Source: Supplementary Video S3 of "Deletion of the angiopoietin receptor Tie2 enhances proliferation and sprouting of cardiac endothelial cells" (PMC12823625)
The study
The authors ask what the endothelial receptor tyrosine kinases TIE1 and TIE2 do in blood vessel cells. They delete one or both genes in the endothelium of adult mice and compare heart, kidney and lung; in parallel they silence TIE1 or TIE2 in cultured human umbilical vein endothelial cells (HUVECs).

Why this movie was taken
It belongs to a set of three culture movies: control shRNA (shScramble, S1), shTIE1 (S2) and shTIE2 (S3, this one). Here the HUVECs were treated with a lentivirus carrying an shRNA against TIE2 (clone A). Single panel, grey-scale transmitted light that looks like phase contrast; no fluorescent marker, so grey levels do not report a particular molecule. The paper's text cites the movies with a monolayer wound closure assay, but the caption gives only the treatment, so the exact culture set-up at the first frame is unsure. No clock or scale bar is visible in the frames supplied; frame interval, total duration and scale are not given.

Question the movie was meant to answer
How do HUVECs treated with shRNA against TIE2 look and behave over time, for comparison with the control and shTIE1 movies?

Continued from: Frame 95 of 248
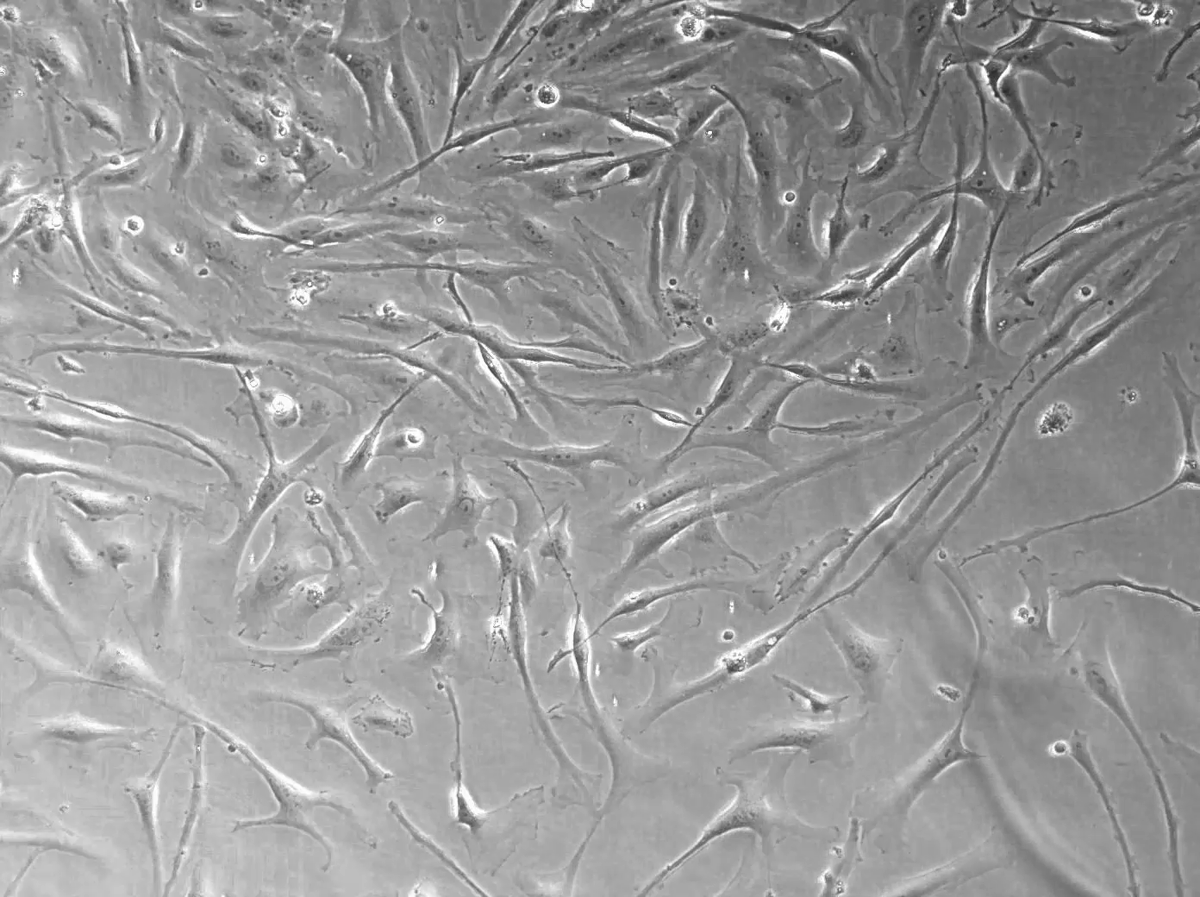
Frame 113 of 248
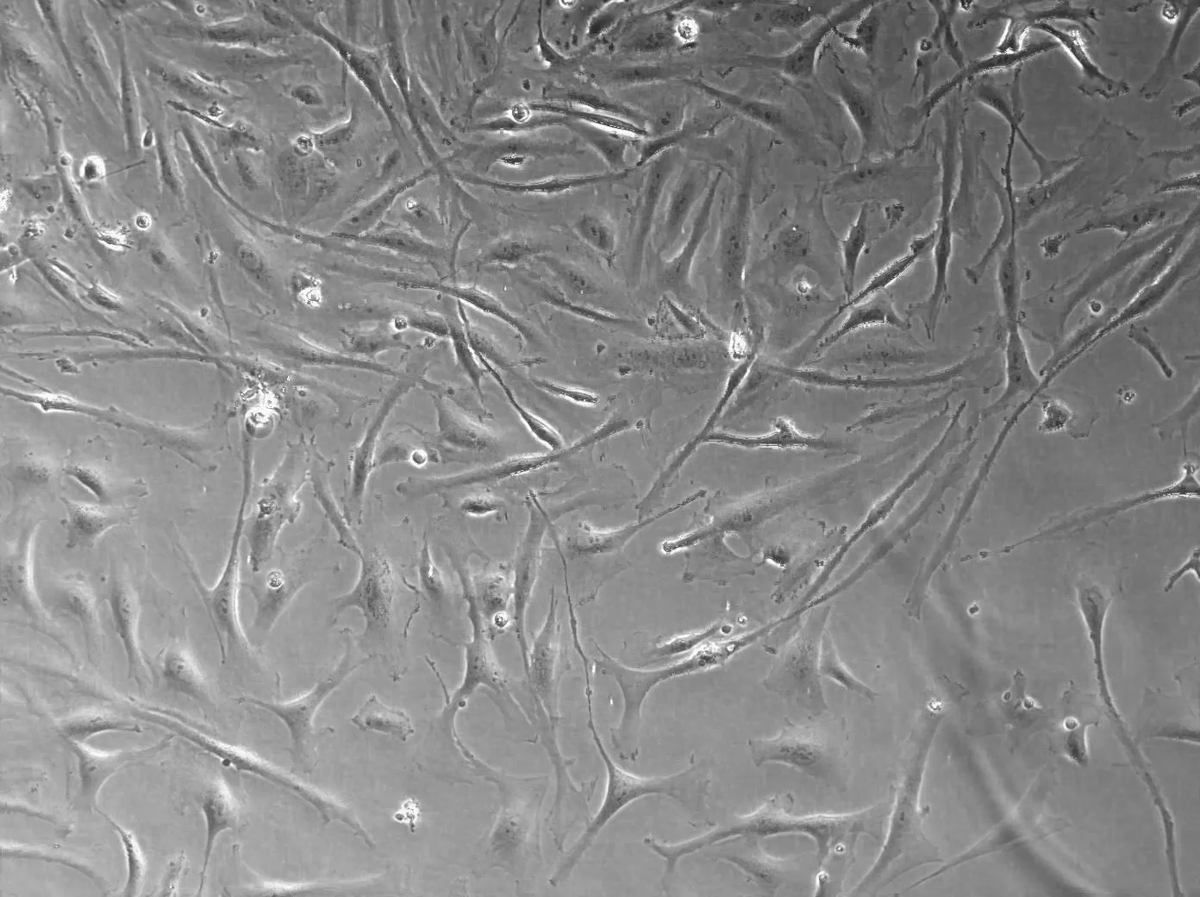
The endothelial cells keep trading side arms for a single long axis, and their overdue tails are now letting go. A forked cell under a bright granular clump lost one arm and became a long spindle. In the sparse area, the thin, curved tail has gone. A crescent-shaped cell first stretched its tail, then drew it in, compacted around its ruffled front and began lengthening along a new axis. Probably myosin pull and adhesion turnover clear the rear, freeing actin assembly to choose another front. Release remains uneven: one cell carried its triangular body into open space while still trailing a very long, beaded thread.

Proliferation also continues. At the edge of the sparse area, a long cell contracted into a bright spindle, became a refractile pair by frame 108 and flattened into two short neighbours, which is convincing division. One isolated spindle shortened steadily, then became a granular, blebbed ball. Apoptosis could do this, but strong cortical contraction also makes blebs, so only its later spreading or failure to spread can tell.

Gaps persist, so TIE2-shRNA cells still form no continuous sheet; only the control can show whether the knockdown is responsible.

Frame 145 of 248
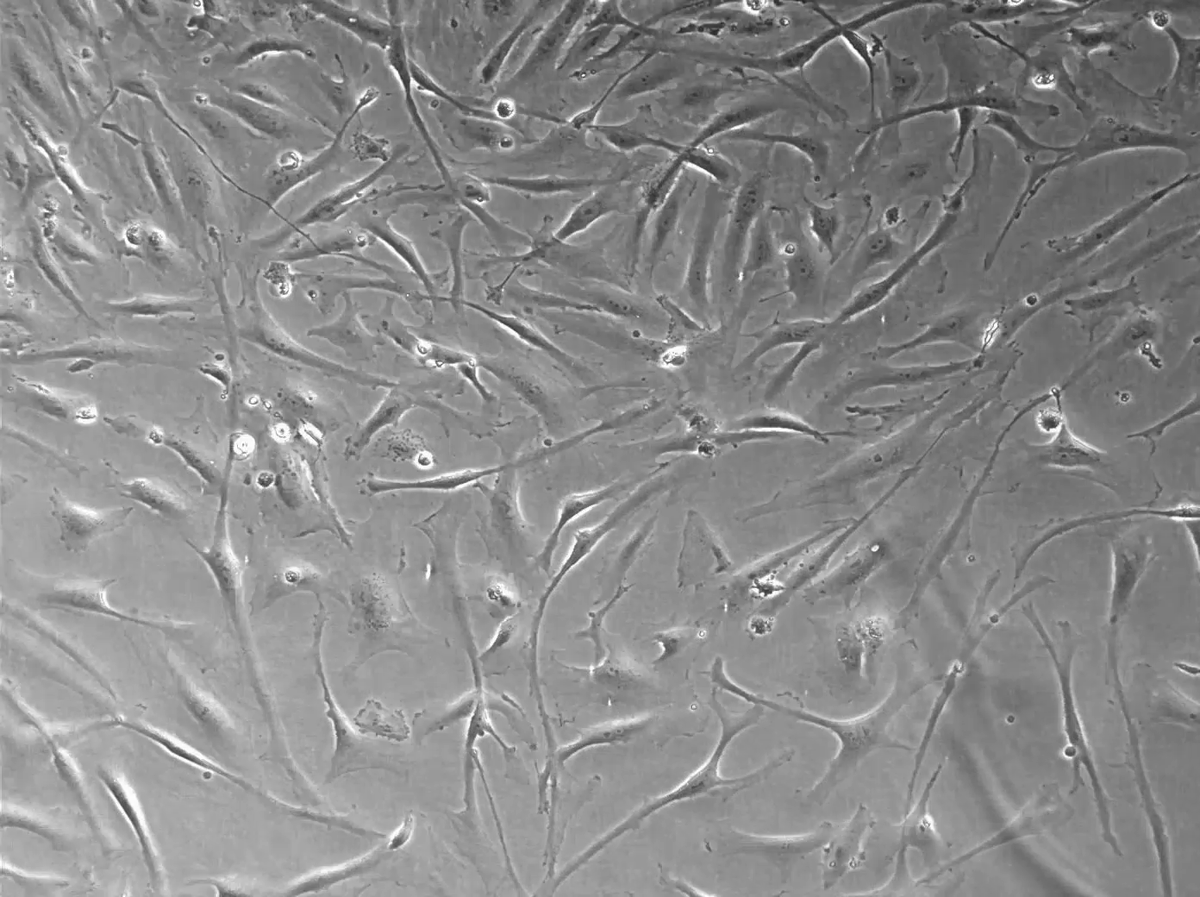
The endothelial cells are still choosing and abandoning fronts, and one has reversed outright. The broad-fronted cell carrying bright granules first held its front, then collapsed it into a narrow tip and withdrew along its own long body toward its neighbours. Rac-driven protrusion probably failed there while myosin pulled the old front in. The very long beaded thread broke early in the interval, leaving short-lived remnants; its owner, once freed, lengthened into a forked cell. In the upper sparse area, a long cell reached a small granular body, pulled in its tail and compacted into a triangle beside it; contact alone cannot show engulfment.

The isolated blebbed ball proved recoverable. It flattened into a small spread cell by frame 120, turned granular again, and ended as a short spindle, so its collapse was contraction, perhaps under stress, rather than death. Another cell turned ragged early and stayed so, which leaves death more likely there. The refractile clump has loosened into separate round bodies, probably detached or dying cells.

Crowded cells still cross in shifting strands, so lasting anchorage between neighbours remains unseen; whether TIE2 loss explains this needs the control.

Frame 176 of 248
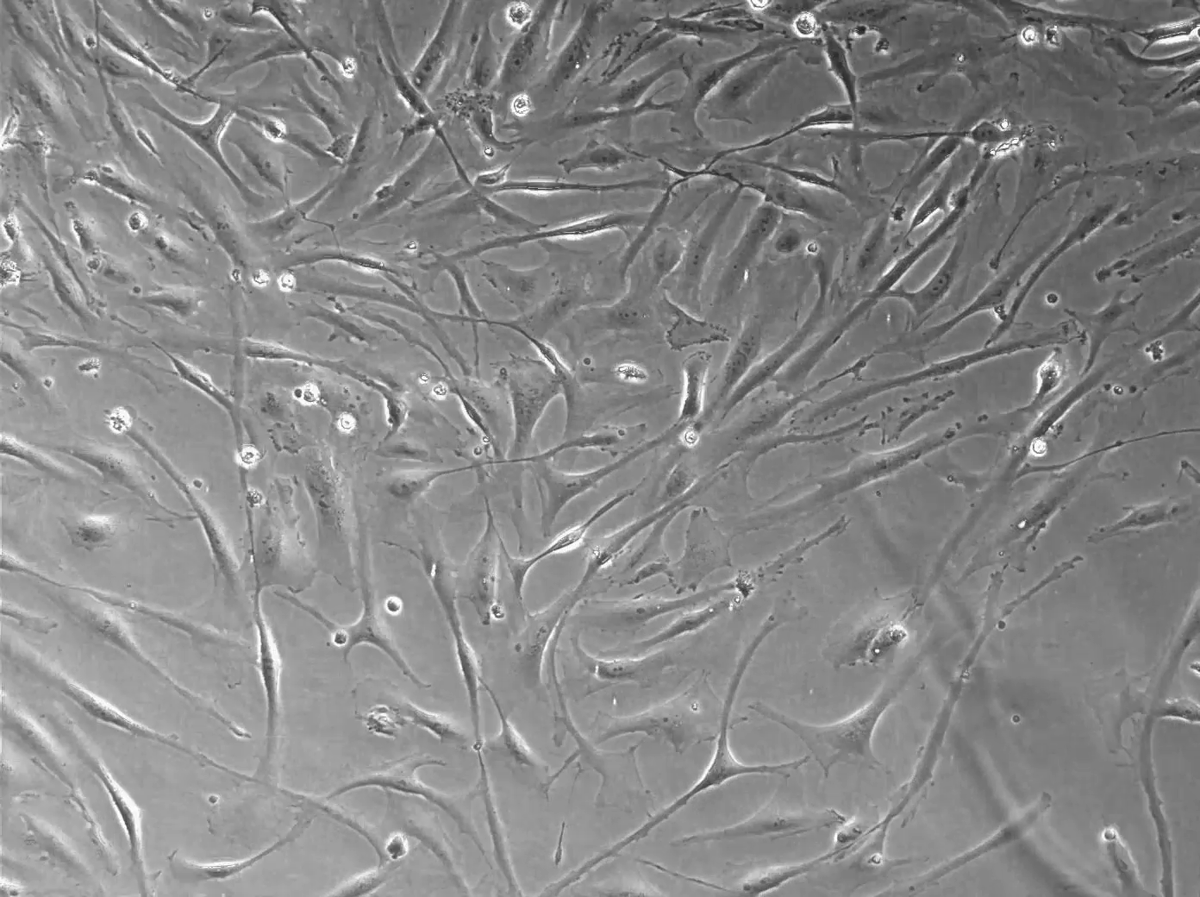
The endothelial cells are still crawling and regrouping rather than closing into a sheet. In the sparse region, a spindle with a small bright bead glided steadily away, emptying the space behind it. A broad, granular cell instead left the open area, narrowed and settled beside another spread cell. The stationary three-armed cell grew one long arm while its body barely moved, probably because opposing traction from its fronts still balances. In the crowded region, cells now border rounded gaps with smooth, concave edges, as expected when actomyosin tension pulls between fixed adhesions, while longer parallel streams fan out nearby.

A central cell contracted into a bright spindle, buckled, then became slender again without two clear daughters, so division is unproven. A granular clump separated into two round bodies that never re-spread, favouring dead or detached material. The round body beside the triangular cell remains distinct, giving engulfment no support.

Persistent gaps alongside vigorous motility again suggest poor sheet stability, but attributing it to TIE2 shRNA needs the control.

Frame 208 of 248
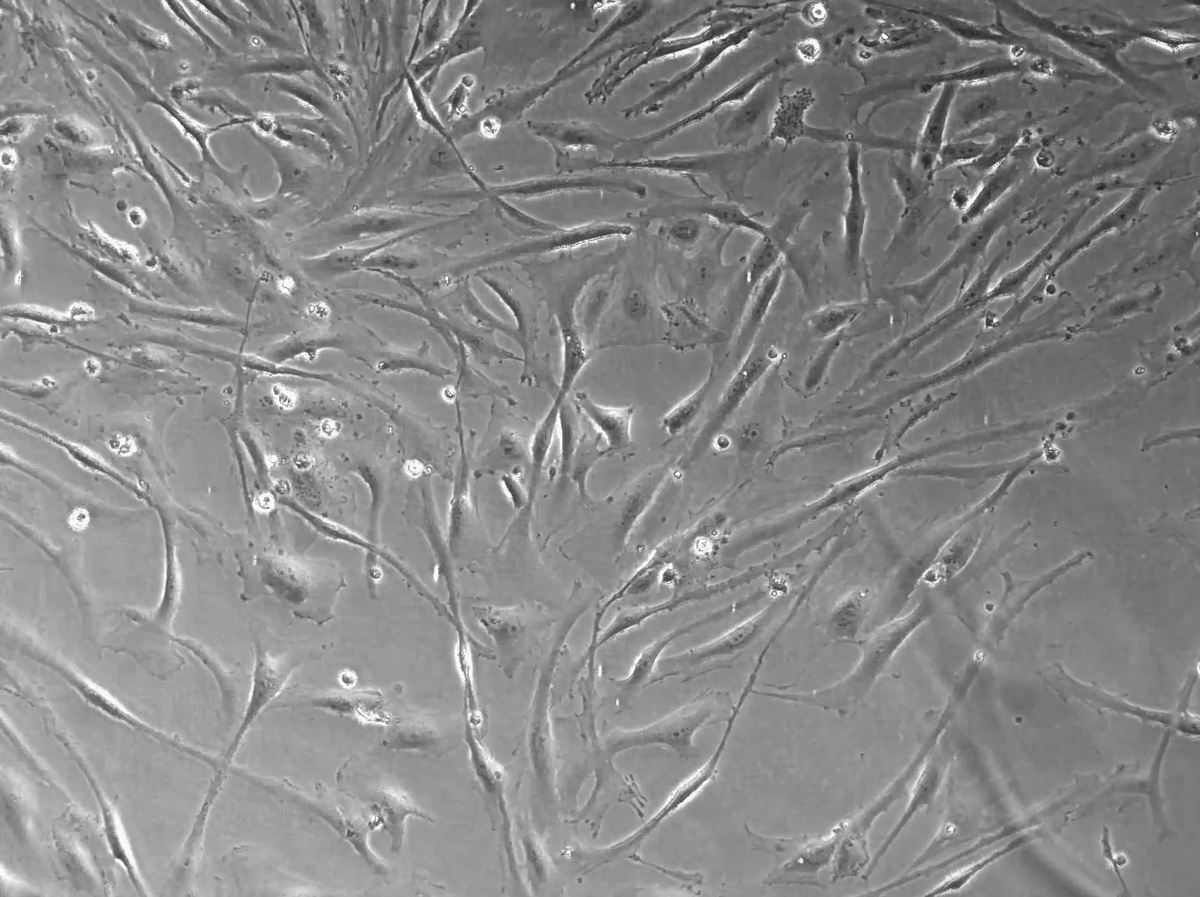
The endothelial cells are still settling tugs-of-war, and two branched cells have given up side arms. The long-stationary three-armed cell in the lower centre drew in one arm and became a long spindle, so the balance I proposed was temporary. Another three-armed cell, to its left, lost its lower arms within a few frames and withdrew toward its neighbours, carrying a bead on its tail. Probably adhesions let go on the losing side, and myosin pulled in the unsupported processes. A triangular cell beside it stretched out and joined a neighbour's strand, consistent with contact guidance.

Crowded cells have re-formed into a converging fan, while open matrix has widened along the sparse side, so motility redistributes cells without closing gaps. A low-domed isolated cell rounded up late, which could be mitosis, detachment or death. Refractile bodies persist over a granular, spread cell, suggesting continuing cell loss or lingering debris. Whether TIE2 loss causes this instability still needs the control.

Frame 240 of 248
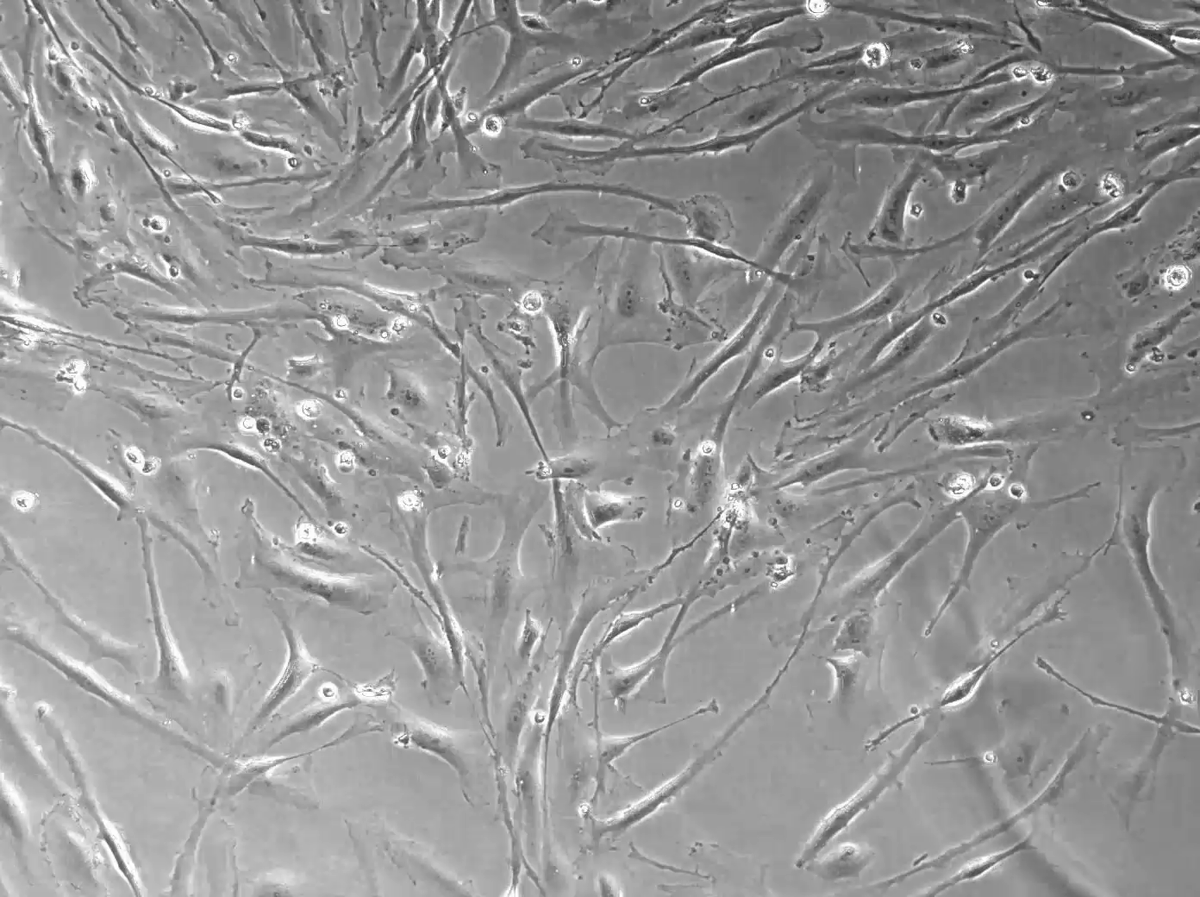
The endothelial cells are still dividing and regrouping near the end of the movie. In the crowded region, a cell quickly became a bright, paired body, then roughened and flattened among its neighbours. That sequence again fits mitotic rounding, cytokinesis and integrin-driven re-spreading, so some cells given TIE2 shRNA can still divide this late.

Below the crowd, a broad, nearly disc-shaped cell drew out over most of the interval into a long, curved two-ended cell, probably as protrusion became confined to its tips and myosin pulled in its flanks. Central strands gathered into a denser parallel stream, and a long cell crept into the sparse area. Others now converge on a refractile, granular node, which may hold debris or dying cells.

An isolated round cell beside the open area stayed round throughout and shifted late, favouring weak attachment or death over mitosis. Smooth-edged gaps persist despite division and movement; only the control can show whether TIE2 loss prevents closure.

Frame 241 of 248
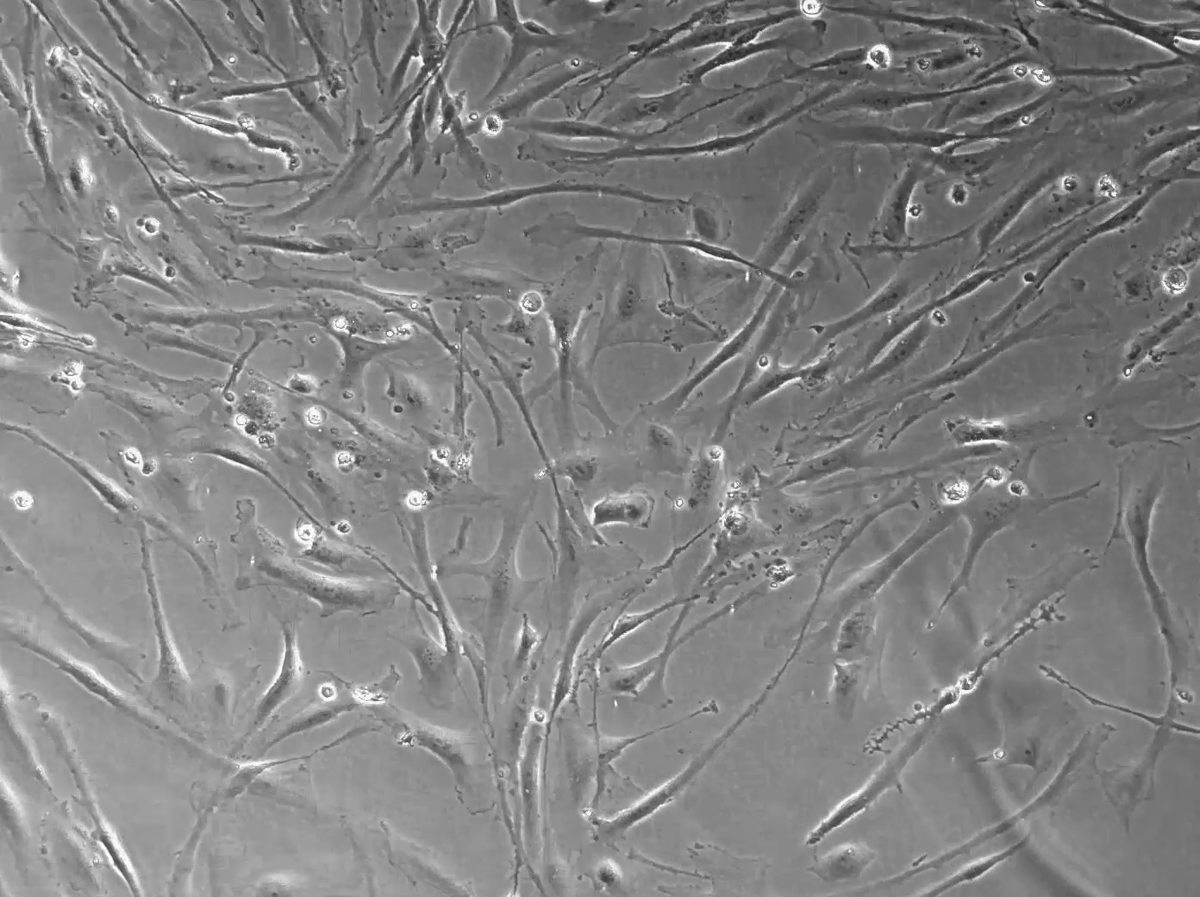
Individual endothelial cells contracted and let go over this single frame step, while the wider pattern held. The clearest case is a long two-ended cell in the sparse area. It had already shortened into a bright spindle with thin, smooth processes; now its middle holds two adjoining refractile bodies, and the processes are crinkled strings of beads on both sides. The step from spindle to refractile pair matches the earlier divisions, so mitosis is probably the best reading, with cytoplasm withdrawing along still-anchored retraction fibres. Early death can also bead a process; re-spreading would separate the two.

Near the centre, a ragged bright cell became a compact, smooth-edged oval, again consistent with contraction. On the other side of the open mesh, a forked cell dropped its side arm toward a refractile body and became a simple crescent, as expected if adhesions failed there and myosin pulled the arm in. A broad curved cell beside it widened a ruffled end, probably through local Rac-driven actin assembly.

The smooth-edged gaps remain, and attributing them to TIE2 shRNA still needs the control.

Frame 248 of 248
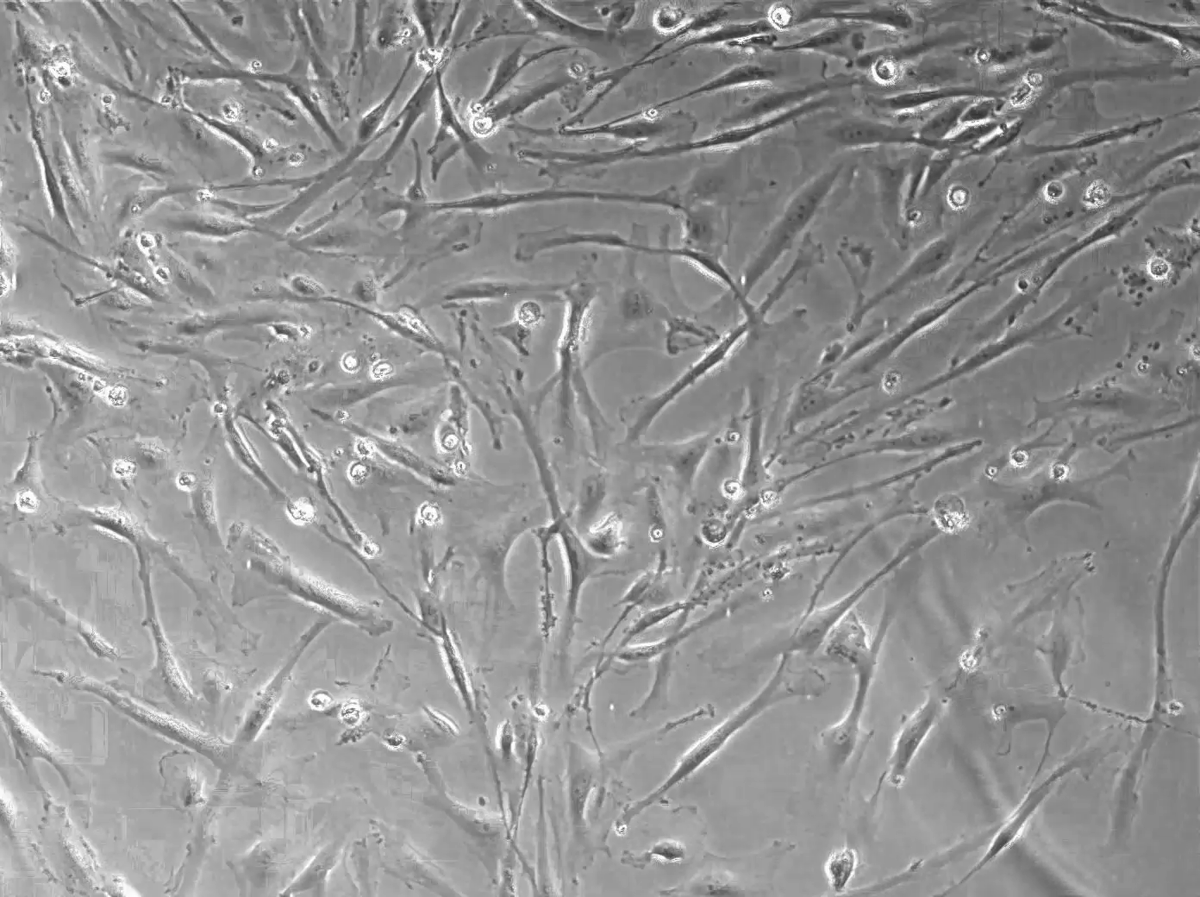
The endothelial cells end the movie still contracting, re-extending and regrouping rather than settling into a sheet. The beaded cell in the sparse area regained smooth, broader processes by frame 243, so its beading was reversible, as after mitotic retraction. Two separate daughters were never clear, however, and round refractile bodies later occupied the site, so its final fate is open. A very long cell beside it drew in its thin upper process and shortened to a spindle, probably as old adhesions failed and myosin pulled the process in.

The compact central cell stayed bright and turned ragged without two clear daughters. A low-domed cell beyond it shrank to a small bright body, and several round bodies in the crowded region never flattened, so some cells are probably dying or detached. The last three pictures differ from one another far more than earlier neighbours did, so the imaging interval probably lengthened and these final changes cannot be called sudden.

After TIE2 shRNA, then, cells attach, polarise, crawl and sometimes divide, yet smooth-edged gaps remain; only the control can assign that to TIE2.

